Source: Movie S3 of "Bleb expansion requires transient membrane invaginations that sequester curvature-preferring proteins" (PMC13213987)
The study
The authors film blebs, which are outward bulges formed where the plasma membrane locally detaches from the actin cortex and is pushed out by cytoplasmic pressure. They ask how membrane shape and membrane-associated proteins are organised while blebs form in cultured cells.

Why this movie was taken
It is part of a screen of fluorescently tagged BAR-domain proteins, which bind membranes and can sense or generate curvature. It shows a bleb in a live HT1080 cell (human fibrosarcoma line) expressing GFP-FBP17, an F-BAR protein (green, the only channel). For bleb imaging, HT1080 cells were treated with 200 µM CK666 (an Arp2/3 inhibitor) for at least 1 h and kept at 37 °C. Imaging was probably on a laser-scanning confocal with a 63× oil objective; whether it is a single optical plane is not stated. There is one panel, with a printed clock from 0 to 39 s, 14 frames, so about 3 s apart. Scale bar 2 µm.

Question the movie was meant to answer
Where is FBP17 in the cell while a bleb forms and changes, and does its distribution change over time?

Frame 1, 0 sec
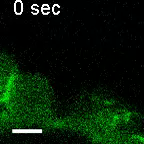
The contractile actin cortex of this HT1080 cell keeps the cytoplasm under pressure. Where the plasma membrane comes loose from that cortex, cytoplasm pushes it out as a bleb. In other blebbing cells, expansion takes seconds to tens of seconds, then a new actin cortex assembles under the membrane and myosin pulls it back. CK666 blocks Arp2/3-branched actin, which generally favours blebs over lamellipodia. FBP17 binds negatively charged lipids through its curved F-BAR dimer, prefers membrane bent inward toward the cytoplasm, as in endocytic pits, and recruits N-WASP and dynamin through its SH3 domain. The movie asks whether it finds such curvature as a bleb changes shape, since the bleb dome bends the opposite way and its neck or nearby folds may suit it better.

The cell edge already carries rounded bulges, probably blebs, though one frame cannot say whether they are growing or retracting. FBP17 fills the left bulge dimly and evenly, with no enriched rim, suggesting a mostly cytosolic pool. It concentrates instead in a band about 2 µm long running inward from the notch beside that bulge, perhaps folded membrane or a bleb's base, and in a few patches in the neighbouring region. Without a membrane marker, folded or overlapping membrane could also brighten the band.

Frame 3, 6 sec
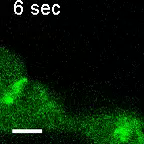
The cell edge is remodelling unevenly. The bleb at the far left pushes outward by roughly 0.5 µm, mostly in the first 3 s. The top of the neighbouring bulge sinks by a similar amount, then its lower flank spreads sideways by about 0.5 µm, leaving a slope. The dim bulge further along withdraws by about 1 µm or more. Pressure is probably still inflating the first bleb while cortical contraction pulls the others back.

FBP17 accumulates at the boundary between the first bleb and its neighbour. Its band brightens by 3 s, stays bright, and tilts as its outer end follows the notch. A cleft squeezed between two bulges should exclude cytosol and look darker, so FBP17 is probably bound to membrane here, either an inward fold in the cleft or the base of the left bleb. Stacked membrane alone is a weaker explanation: in a companion movie with a membrane dye, a bright contact between two blebs carries no visible FBP17. The expanding dome stays dim with no enriched rim, as expected for outward curvature.

FBP17 also gathers into a patch about 1 µm wide in the withdrawing region between 3 and 6 s. Retraction may be crumpling membrane into folds it can bind. The sinking bulge brightens by more than half throughout its body by 6 s, so its slightly brighter slope is not clear evidence of local binding; thickening or a focus shift could contribute.

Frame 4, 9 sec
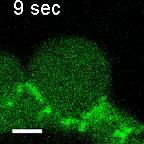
A new bleb nearly 6 µm wide has burst from the sinking slope and the low cell edge beside it, advancing its front roughly 4 µm in one 3 s interval. That exceeds 1 µm/s, and this pace fits pressure-driven inflow after the membrane detached or the cortex tore. Contraction that pulled the neighbours back may have raised the local pressure.

FBP17 fills the dome dimly and evenly, again with no enriched rim, so most of it there is probably cytosolic. It concentrates instead in a broken arc across the bleb's base, mostly about 0.5–1 µm inside the 6 s cell edge. FBP17 may be held on the cortex left behind or on folds and tubules still anchored to it. A companion membrane-dye movie supports the second view, since FBP17 sites appear at the base of an expanding bleb within seconds and overlap dye-positive membrane there; this movie alone cannot show it. A broader zone marks the right shoulder, where neck membrane may curve inward.

The old cleft band has mostly dispersed into a spot and a bent outer segment, so FBP17 rearranges within seconds. The left bleb has stopped advancing and slipped back about 0.3 µm.

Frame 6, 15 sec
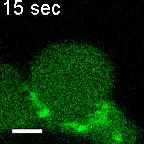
The new bleb has stopped growing. Its front slips back about 0.4 µm over 6 s, but the FBP17 arc at its base moves inward by a similar amount, so bleb height is nearly unchanged. The bleb is therefore probably being carried inward with the cell edge, by contraction or whole-cell drift, while inflow and membrane resistance roughly balance. The left bleb withdraws about 0.8 µm, more than this shared shift, so it is really retracting.

FBP17 stays at the base and gathers into fewer, denser pieces. On the left, the bent segment and separate spot join by 12 s into one streak ending in a bright knot, while its outer hook fades. The two middle pieces also join. FBP17 may be clustering on folds held by the old cortex or squeezed together as that cortex contracts. The broad shoulder zone persists. The dome still shows no rim, so FBP17 gives no sign of recruitment to the stalled bleb's membrane.

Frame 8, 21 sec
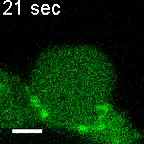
The new bleb is probably turning from stall to retraction. Its front holds until 18 s, then slips back about 0.3 µm and flattens by 21 s. The FBP17 marks at its base barely move, so unlike the earlier shared shift, this shortens the bleb itself. A new contractile cortex may be forming under the dome, but actin is not labelled and a small focus change could contribute. The left bleb continues to withdraw.

FBP17 breaks into discrete sites around the base. The left streak splits into two spots, while the left wing of the middle piece fades. On the right, the broad shoulder zone resolves into a short bar running inward from the neck notch, joined by a thinner stem to the basal piece. This suits binding to inward-folded neck membrane, and the splitting suggests local assembly and loss on separate folds rather than simple squeezing together. The dome still shows no rim, so FBP17 is not visibly recruited as its front begins to slip.

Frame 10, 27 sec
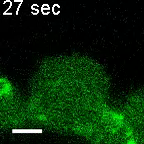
The central bleb is now clearly retracting: its front withdraws about 0.2 µm by 24 s and another 0.4 µm by 27 s while the dome narrows. A contractile cortex is probably pulling it in. Meanwhile a new bulge pushes out beyond its right neck, advancing up to about 3 µm in 6 s. Cytoplasm squeezed from the retracting blebs might help fill it, though flow is not visible.

FBP17 redistributes with this handover. Its left spots and basal streak persist at 24 s, then fade by 27 s, probably as those folds flatten or the protein unbinds; a focus shift could contribute. A new band forms from the right notch along the new bulge's base, near the old cell edge, repeating the earlier arc. The left bleb shrinks into a bright knob, where FBP17 may bind membrane crumpled by retraction. The central dome still lacks a rim, so retraction alone has not produced visible enrichment there.

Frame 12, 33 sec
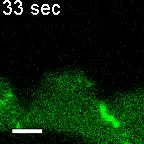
The central bleb is still retracting: its front withdraws about 0.45 µm by 30 s and roughly another 0.6 µm by 33 s, while its right flank pulls in by about 1 µm. Contraction of a reassembled cortex remains the likely driver. The new bulge mainly broadens toward this space, with little further outward advance.

FBP17's diffuse band along the new bulge's base straightens by 30 s, then sharpens into a rod about 2 µm long running inward from the notch, while the spots deeper along the base mostly fade. The rod is therefore probably the surviving outer part of this bulge's basal arc, and loss of FBP17 around it may explain the sharpening as well as gathering would. It also lies where an expanding and a retracting bulge meet, like the band at 3–6 s, so a pinched inward fold is possible. However, bleb contact alone did not collect visible FBP17 in the companion membrane-dye movie. A fold turning edge-on could also sharpen the rod.

The left knob stays bright at 30 s, then breaks into weaker patches as the region broadens, perhaps because crumpled membrane unfolds. FBP17 now also forms small clumps near the central bleb's tip and right flank at 33 s, the first local enrichment in this dome. Retraction may be folding its excess membrane, although there is still no continuous rim.

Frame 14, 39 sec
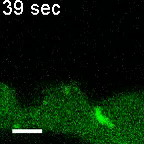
The central bleb keeps retracting but slows, its front withdrawing about 0.5 µm by 36 s and a further 0.3 µm by 39 s while its right flank pulls in. The new bulge has stopped advancing, so its filling pressure is probably now balanced.

FBP17 holds its rod at the cleft between them, at the edge of the new bulge's base. The rod follows the notch, shifting about 0.4 µm toward the retracting bleb, while it shortens from about 2 to 1.7 µm and loses roughly a third of its signal. This shared movement suggests FBP17 is bound to membrane anchored there, which may be getting shallower, or FBP17 may be unbinding at its deep end.

The left bleb's patches fade into an even signal, consistent with crumpled membrane smoothing out. FBP17 clumps persist just inside the central bleb's tip at 36 and 39 s, one of them in nearly the same place in both frames, so they are unlikely to be noise. They probably mark folds forming as the shrinking bleb has excess membrane; in a companion movie of HT1080 blebs, FBP17 patches likewise appear on retracting bleb membrane and not on expanding domes. Across the movie, FBP17 enriches at bleb bases and clefts and on late-retracting blebs, while expanding domes show no visible rim.

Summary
Blebs form when pressure pushes plasma membrane off the actin cortex; in other cells, a rebuilt contractile cortex then retracts them. FBP17 prefers membrane bent toward the cytoplasm, though studies differ on whether its F-BAR domain (PMC12864879) or a neighbouring disordered region (PMC7649350) does most of the sensing.

Several blebs overlapped here. From 0 to 6 s the first bleb grew slightly beside a sinking neighbour, and FBP17 brightened in a band at their boundary. Between 6 and 9 s a central bleb nearly 6 µm wide burst out roughly 4 µm, probably driven by pressure. FBP17 was dim and even in its dome but formed a broken arc across its base. The arc condensed and split into spots by 21 s as growth stalled.

The central bleb then retracted, faster after 24 s and slowing at the end, its front finishing about 3 µm behind its 9 s position. Meanwhile a third bleb emerged after 21 s, reaching about 3 µm by 27 s. FBP17 left the central bleb's base, lined the third bleb's base, and was trimmed by 33 s to a rod at the cleft between them, lasting to 39 s.

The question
The movie clearly shows that FBP17's distribution changes, but only partly shows what it binds. FBP17 concentrates at bleb bases and necks (9–30 s) and in clefts between blebs (3–6 s and 33–39 s) that may be edges of those bases, rearranging within 3 s. Dome signal is dim and even during expansion, stall and early retraction, with no visible rim, so FBP17 does not detectably coat the expanding membrane. Late retraction differs: the shrinking first bleb brightens from 24 s and peaks at 27–30 s, and clumps appear near the central bleb's tip at 33–39 s. Without membrane or actin markers, binding to inward folds remains an inference in this movie, and focus shifts could contribute. A companion membrane-dye movie supports it, because FBP17 overlaps dye-positive membrane at a bleb base while a dye-bright contact between blebs shows none.

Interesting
1. FBP17 marks a dense structure at a cleft twice. The later rod is continuous with the third bleb's basal arc and moves with the notch, so base membrane may persist longest at its edge. Pinching by opposing blebs is an alternative, weakened by the FBP17-free contact in the dye movie. CK666 was present, so this may not need Arp2/3 activity. Confidence is moderate. Test with a membrane dye, curvature-binding mutants and a CK666 washout.

2. FBP17's basal arc stays within about 1 µm of the old cell edge after the membrane front moves about 4 µm away. It may mark tubules or folds anchored to the abandoned cortex. The location is fairly certain, the cause is not. Test with actin and membrane labels in fast z-stacks, and by electron microscopy.

3. FBP17 brightens in the first bleb's shrunken knob from 24 s, then becomes even by 39 s, and forms tip clumps in the central bleb from 33 s. Retraction may crumple membrane that later smooths out or is internalised. Confidence is moderate that late-retracting blebs gain FBP17, since a companion movie shows it repeatedly, but low for the mechanism. Test by ratioing FBP17 to a membrane marker across many blebs, with dynamin imaging and an endocytic tracer.

